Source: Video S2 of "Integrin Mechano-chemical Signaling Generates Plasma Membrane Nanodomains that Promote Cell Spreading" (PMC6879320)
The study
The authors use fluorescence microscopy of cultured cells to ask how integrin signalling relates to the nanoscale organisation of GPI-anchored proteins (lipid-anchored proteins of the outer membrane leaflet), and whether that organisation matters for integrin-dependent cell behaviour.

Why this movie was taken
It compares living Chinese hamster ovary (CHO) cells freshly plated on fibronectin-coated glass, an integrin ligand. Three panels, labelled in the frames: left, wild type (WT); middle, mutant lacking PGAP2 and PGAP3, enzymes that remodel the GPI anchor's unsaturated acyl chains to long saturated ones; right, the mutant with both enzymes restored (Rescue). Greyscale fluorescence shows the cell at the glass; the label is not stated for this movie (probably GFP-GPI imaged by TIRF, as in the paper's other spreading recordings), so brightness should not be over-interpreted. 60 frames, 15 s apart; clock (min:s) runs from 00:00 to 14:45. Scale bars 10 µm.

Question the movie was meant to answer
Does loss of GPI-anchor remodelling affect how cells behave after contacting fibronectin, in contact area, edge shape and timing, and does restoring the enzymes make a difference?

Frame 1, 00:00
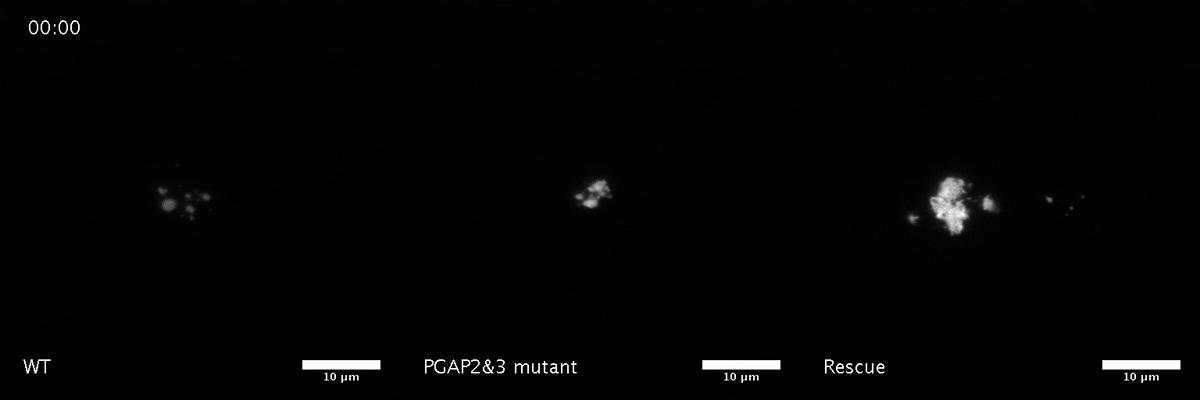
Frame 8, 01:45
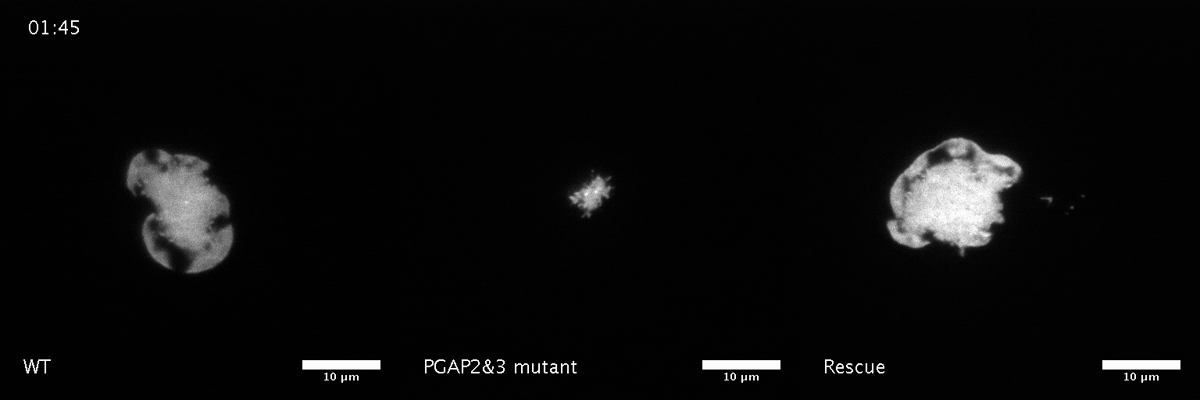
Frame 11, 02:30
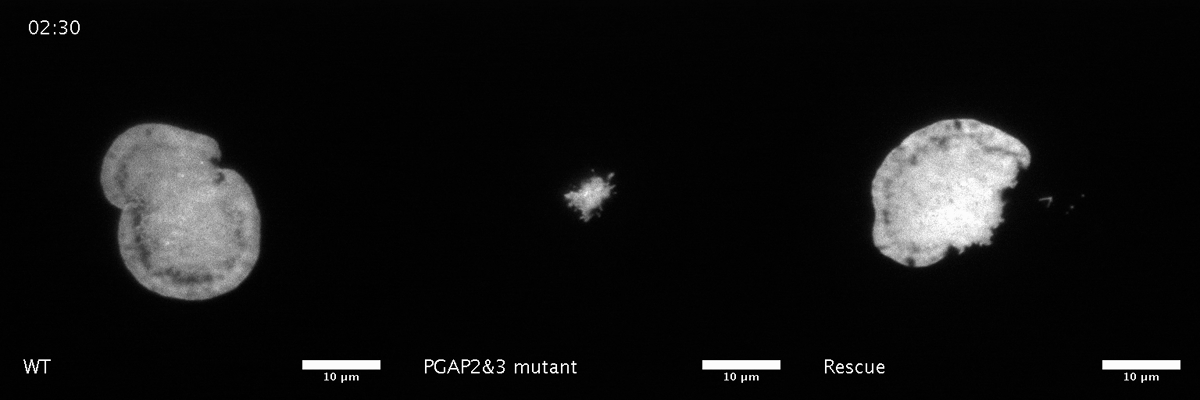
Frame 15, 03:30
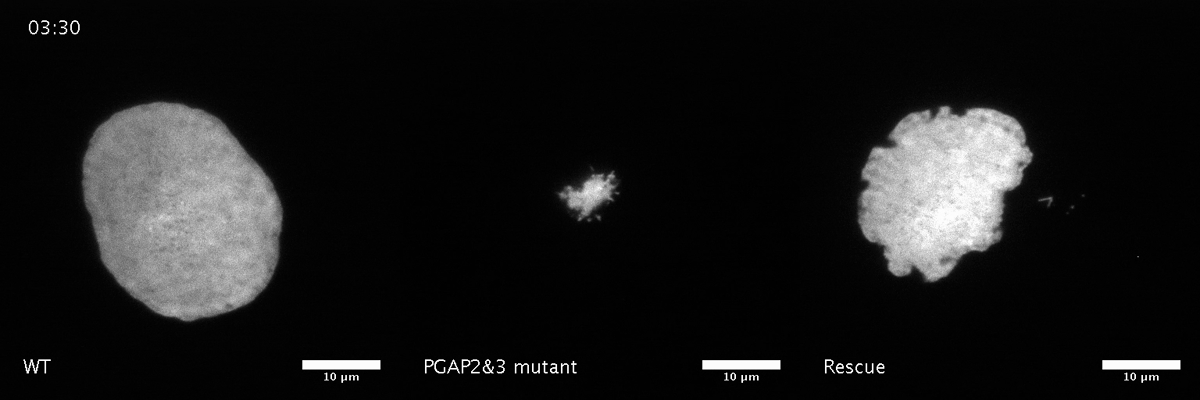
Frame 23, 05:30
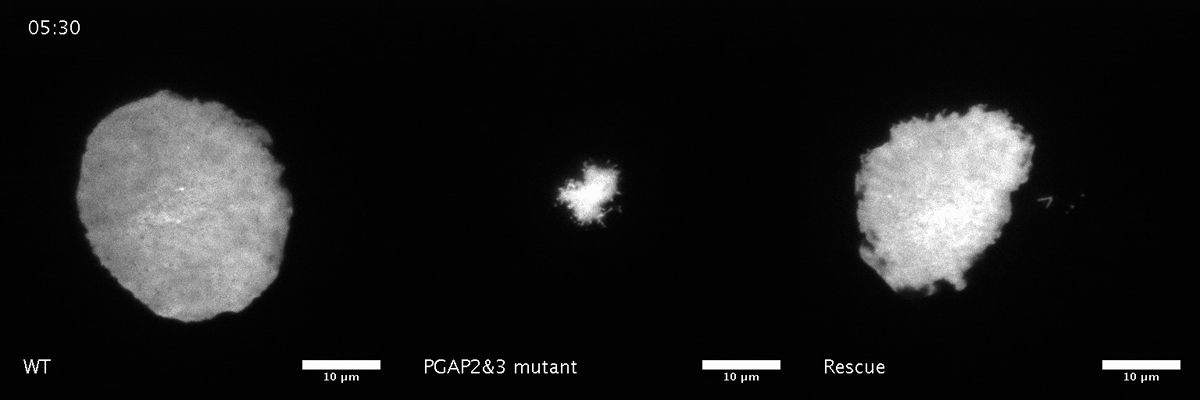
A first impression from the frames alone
Two separable modes of contact growth: the mutant may keep slow ragged creep and lack only the switch to fan-like spreading. Seen: the rescued cell first fills a compact, jagged core (00:00-00:45), then sends out smooth crescents ahead of it (01:15-02:00). Its side facing the flecks stays jagged and nearly still while the opposite side fans out. The mutant grows throughout with the same jagged look, by short projections and infilling, and never forms a smooth broad rim. Inference: GPI-anchor remodelling may be needed for a local switch from adhesive zippering to lamellipodial protrusion, rather than for adhesion or contact growth in general. Both modes coexisting in one rescued cell argues that the switch is local, not cell-wide. With one cell per genotype this is a hypothesis.

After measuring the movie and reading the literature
Mutant cells creep but never fan out
In the three mutant cells that could be followed, contact with the glass grew slowly with a ragged or blebbing edge and no broad fan-like burst, which the paper already reports; the small extra is that in three cells able to fan out, the burst started in some parts of the edge before others.

The tests the claim most needs, actin, Arp2/3 and Rac at the mutant edge, cannot be run on these movies. One that could be run, whether GPI clustering locally precedes fanning in Video S1, gave no consistent support: signs varied, and rim that had just advanced fast had higher, not lower, anisotropy at frames 10-11. After a left-right trend was removed the relation was negative but mostly weak, in one cell.

A rounded cell landing on fibronectin first makes a small ragged patch, then usually bursts outward behind a broad thin sheet. The first reader proposed that cells unable to remodel GPI anchors keep the first behaviour and lack only the second, switched on locally.

The two edge modes are real. Of 24 edge sectors, 24 in wild type and 21 in the rescued cell exceeded 2.5 µm/min, and none did in the mutant. The mutant contact still grew from 12 to 141 µm2. On the rescued cell the fanning side moved at 4.2 µm/min and the ragged flank at 1.0, against 0.32 in the mutant.

Several measurements went against the description. The flank was not still at first, and crept three times faster than the mutant before stalling. Core infilling was fast beneath the fans, so it is not an independent slow mode. Part of the flank was later overtaken by the fast zone. The mutant made small transient lobes, and late rescued edges became as ragged as the mutant's.

In Video S3, neither of two fully followed mutants fanned in 62 minutes; one had a beaded bleb margin and the other ruffle-like flaps. So three of three mutants followed lack the fan. Fan onset was staggered between sectors in three of three cells that fan in the TIRF movies.

The paper already says that the mutant lacks the fast P1 phase and protrusive lamellipodia, spreads by blebs and has normal integrin activation; Fig. 7E plots the missing peak, with partial rescue. Blebbing or filopodia in P0, and phases built from local modules, are known in fibroblasts. 'Zippering' is probably the wrong word. That this one TIRF edge consists of blebs is inferred. Fibroblasts without Arp3 spread well, so lost lamellipodia alone may not explain the slow growth.

What remains new is small: staggered P1 onset in three cells and sector speeds. Its cause is untested.

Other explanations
1. Adhesive zippering as the main process (first reader). For: short projections and infilling. Against: blebs reported and seen; rescue infill under fans is fast. 0.15.
2. Merely delayed fan beyond 14:45. For: movie is short. Against: 0 of 2 S3 mutants fan in 62 min; mean area low to 90 min (Fig. 7D). 0.07.
3. Slow Arp2/3 lamellipodia. For: transient lobes at frames 27-31, flaps in one S3 mutant. Against: no sustained smooth rim; fewer small peripheral adhesions in mutants (Fig. S7G-H). As main mode 0.1; minor contribution 0.4. Untestable without actin markers.
4. Rescue flank held by a local obstacle or debris. For: flecks beside it. Against: staggering also in WT and S1. 0.2.
5. Threshold or TIRF artefact. Against: stable at thresholds 15-60. 0.03.

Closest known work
Nearest: PMC6879320 (source, opened): same mutant, same missing P1 with adhesion intact; differs in bleb-based rather than zippering, and whole-cell averages.
PMC2581916 (opened in passages): P0 blebbing or filopodia, P1 continuous, P2 periodic contraction; local motility modules combine into a global phase; anisotropic filopodial cells lack P1; no GPI-anchor mutant.
PMC7882613 (opened in passages): fibroblasts without Arp3 or lamellipodia spread efficiently with filopodia, so lamellipodium loss alone need not slow spreading; different cells, no GPI remodelling.
PMC4773234, PMC3728925: seen in search only.
Left as new: only sector-wise stagger of P1 onset in three cells, and sector speeds of mutant and rescue edges.

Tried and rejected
Local nanocluster test (Video S1, one cell, anisotropy read back from the colour map): if low rim anisotropy locally precedes fanning, it should correlate negatively with next-30-s sector speed. In the onset window the sign varied (rho -0.39, 0.05, -0.36, 0.56, 0.23, 0.25 at frames 5-10; 7-24 sectors); rim that had just advanced fast had higher anisotropy at frames 10-11 (rho 0.64, 0.82), the opposite sign. After removing a left-right trend the future-speed values were all negative (-0.75 to -0.02, frames 5-15) but mostly weak, few sectors early; the paper warns of one-sided TIRF scatter. Inconclusive, not support.
Shared creep speed: rejected, rescue flank 3 times faster. Core infill as an independent slow mode: rejected. Delayed fan in Video S3: none. Search for other GPI-remodelling spreading papers: only the source.
Cannot be run: actin, Arp2/3, Rac, photoactivation.

